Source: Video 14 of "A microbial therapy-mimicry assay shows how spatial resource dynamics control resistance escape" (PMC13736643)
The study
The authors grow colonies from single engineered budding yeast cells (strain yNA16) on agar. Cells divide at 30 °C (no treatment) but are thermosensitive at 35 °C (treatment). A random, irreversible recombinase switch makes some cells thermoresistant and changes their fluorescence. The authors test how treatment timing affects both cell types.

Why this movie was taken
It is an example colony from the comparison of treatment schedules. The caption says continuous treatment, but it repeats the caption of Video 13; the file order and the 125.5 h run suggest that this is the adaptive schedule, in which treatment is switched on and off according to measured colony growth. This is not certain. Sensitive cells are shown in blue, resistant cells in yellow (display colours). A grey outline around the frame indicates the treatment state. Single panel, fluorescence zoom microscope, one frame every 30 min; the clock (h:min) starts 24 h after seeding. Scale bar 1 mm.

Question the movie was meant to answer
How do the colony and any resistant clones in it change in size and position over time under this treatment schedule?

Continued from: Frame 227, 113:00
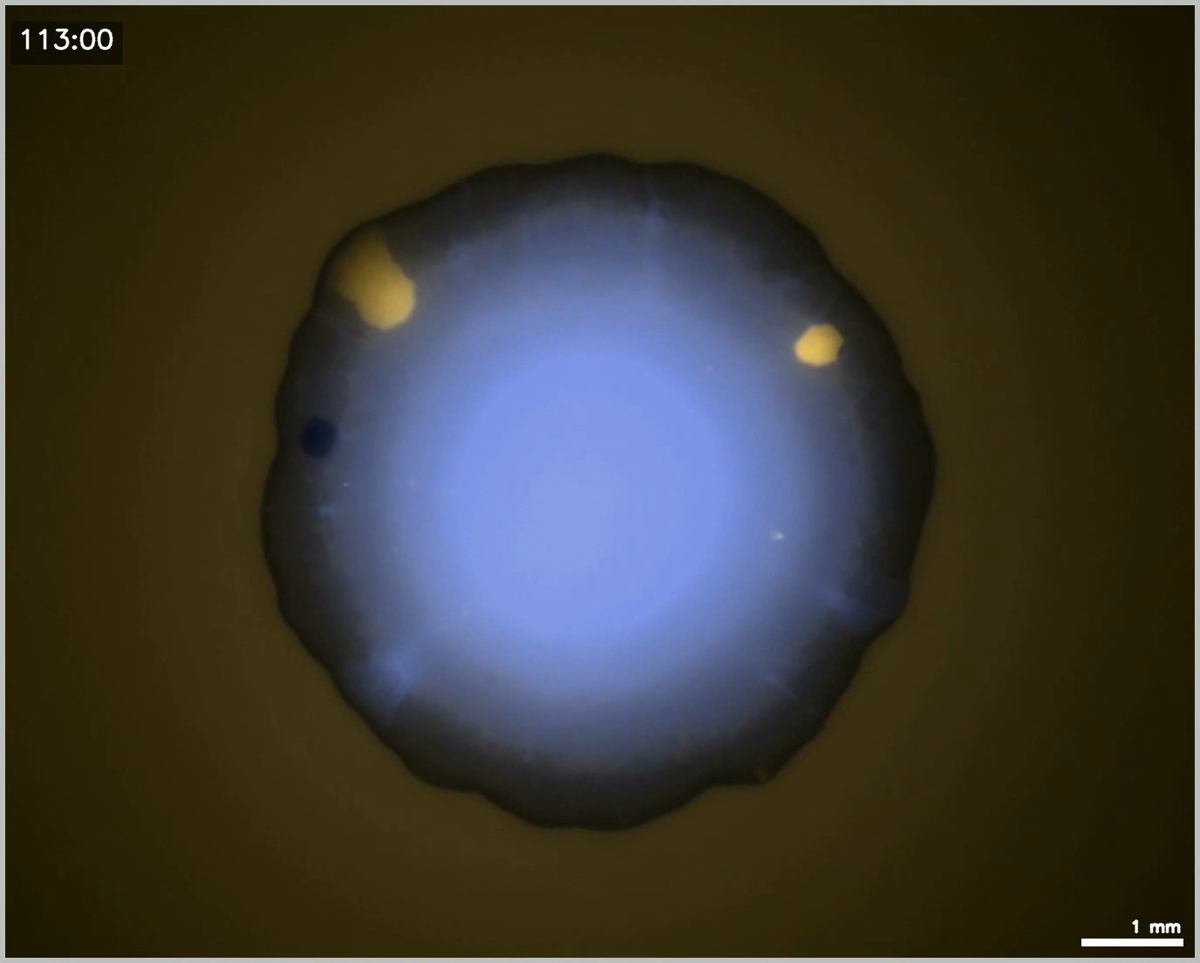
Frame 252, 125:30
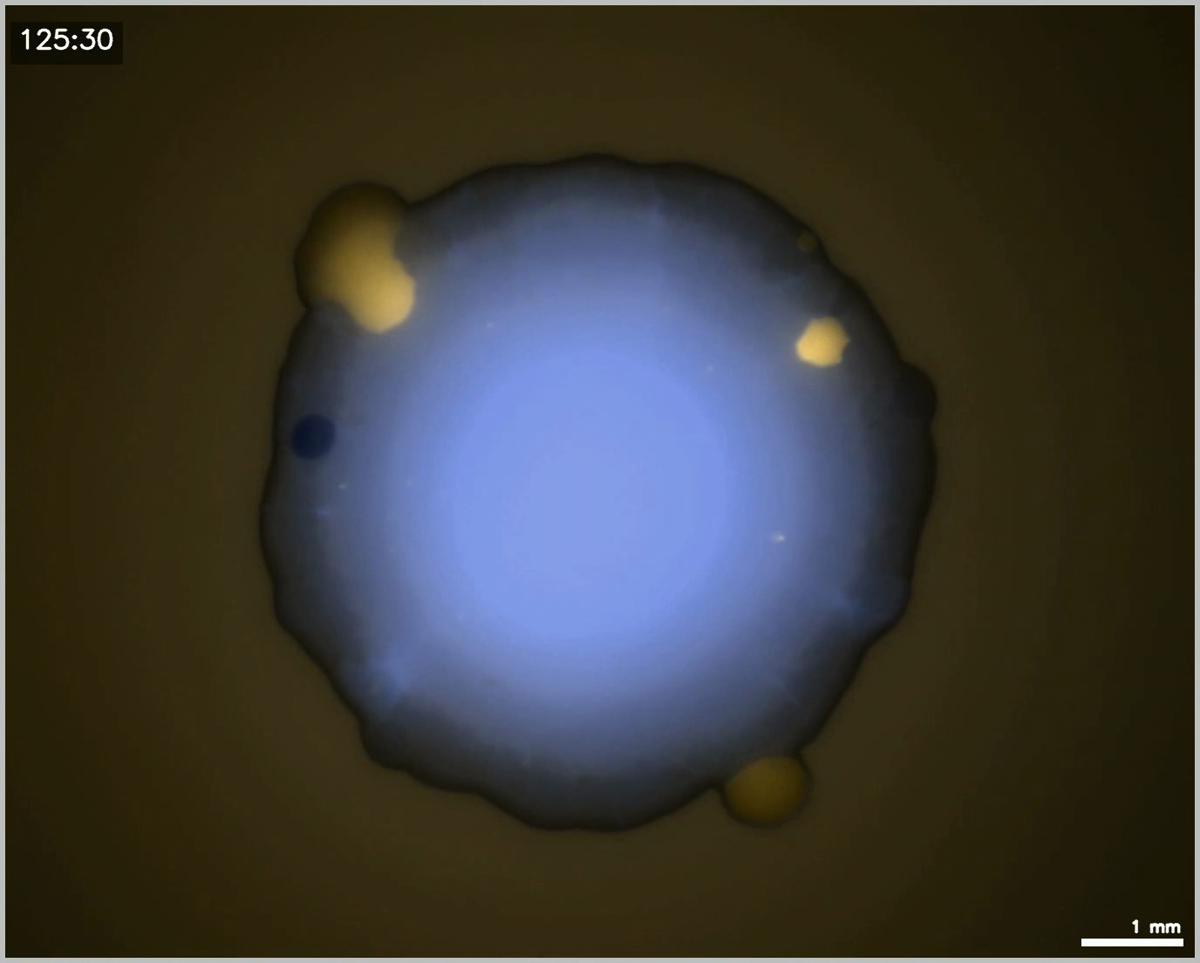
Under sustained heat, resistant cells have broken through the stalled sensitive rim and now drive nearly all outward growth. The larger clone swells past the margin as a smooth dome, lengthening from about 0.95 to 1.5 mm while its inner boundary stays put. The rim speck proves to be a clone, growing from about 0.1 to 0.9 mm; free space at the edge lets it overtake the enclosed clone, which stays near 0.5 mm. A new resistant speck appears at the margin beyond that one.

Most sensitive rim is static. Treatment has now lasted over 30 h, twice as long as before; if growth controls it, resistant expansion may be masking the sensitive arrest.

Sensitive reporter brightens in the outer band despite heat, as it did behind the earlier stalled rims, so arrested cells may simply accumulate it or the band may thicken. Two small bulges dim in both reporters also grow, possibly young resistant clones. The dark spot enlarges slightly, its identity still unresolved.

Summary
A budding yeast colony spreads mainly through dividing cells near its rim, so heat sensitivity there sets colony growth. The sensitive population expanded at about 70 µm per hour until roughly 21:00. Treatment, which began at 18:00, then slowed it gradually, almost halting it by 30:00-32:30. Release (30:30) was followed by a long lag and lobed regrowth by 57:00. A second heating (from 54:30) nearly stopped the rim by 66:30. Release at 70:30 again brought a lag, with regrowth after about 88:00. The third heating, from 94:00, lasted to the end.

One probable resistant clone, about 0.1 mm wide, grew near the rim during the first pause and then stalled behind the front. Larger resistant-reporter patches appeared behind the rim from about 71:00-80:00 and enlarged while sensitive neighbours were stalled. Under the final heating, the sensitive rim largely stopped by 113:00, but resistant cells with access to the edge kept dividing and bulged onto free agar. At 125:30 the sensitive colony was about 6.7 mm wide and made up most of the area, with the largest resistant clone about 1.5 mm long.

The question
The movie answers this partly. The sensitive colony grew in three bursts, from 0.65 to about 4.2, 5.5 and 6.65 mm wide (00:00, 32:30, 66:30, 113:00). Resistant clones became conspicuous late and near the rim (82:30). One extended outward from an almost fixed inner boundary and broke through the margin, another grew at the opposite rim to about 0.9 mm, and a third, enclosed behind the front, stayed near 0.5 mm (97:00-125:30).

Switching times remain unknown, because small or dim clones are hidden, and height is not measured. The irregular on-off outline, released when growth stalls and restored when it resumes, supports the adaptive schedule. In the study's continuously heated colony, resistant clones broke through the margin by about 50:00 and rivalled the sensitive core by about 105:00; here clear breakthrough came only after about 115:00. That fits a schedule that delays resistant takeover, but these are single colonies and switching is random.

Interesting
Heat injury outlasts heat. Sensitive rim cells slowed over roughly ten hours but needed about 17-18 h after each release before clear regrowth, along a scalloped margin. The untreated colony kept expanding throughout, so nutrients are not the main cause; surviving cells may be few, or repair slow. I am confident of the lag, not its cause; viability staining and single-cell imaging of rim cells after release would separate these.

Resistant clones grew during the permissive interval (70:30-94:00), when sensitive neighbours were still recovering. Yet clones also grow under continuous heat, so what helps them is probably the stalled sensitive rim, not the pause itself; recovered sensitive cells can then enclose them. I am moderately sure; varying pause length and measuring clone volume in three dimensions, with early switched cells counted, would test this.

A dark spot grew to about 0.4 mm, carried outward with the rim. It began exactly where the regrowing rim engulfed a particle on the agar (57:00), so a contaminant or a cavity is as likely as a clone lacking both reporters. I am confident of its origin, not its identity; sampling it, then plating at 35 °C and sequencing the switch locus, would decide.

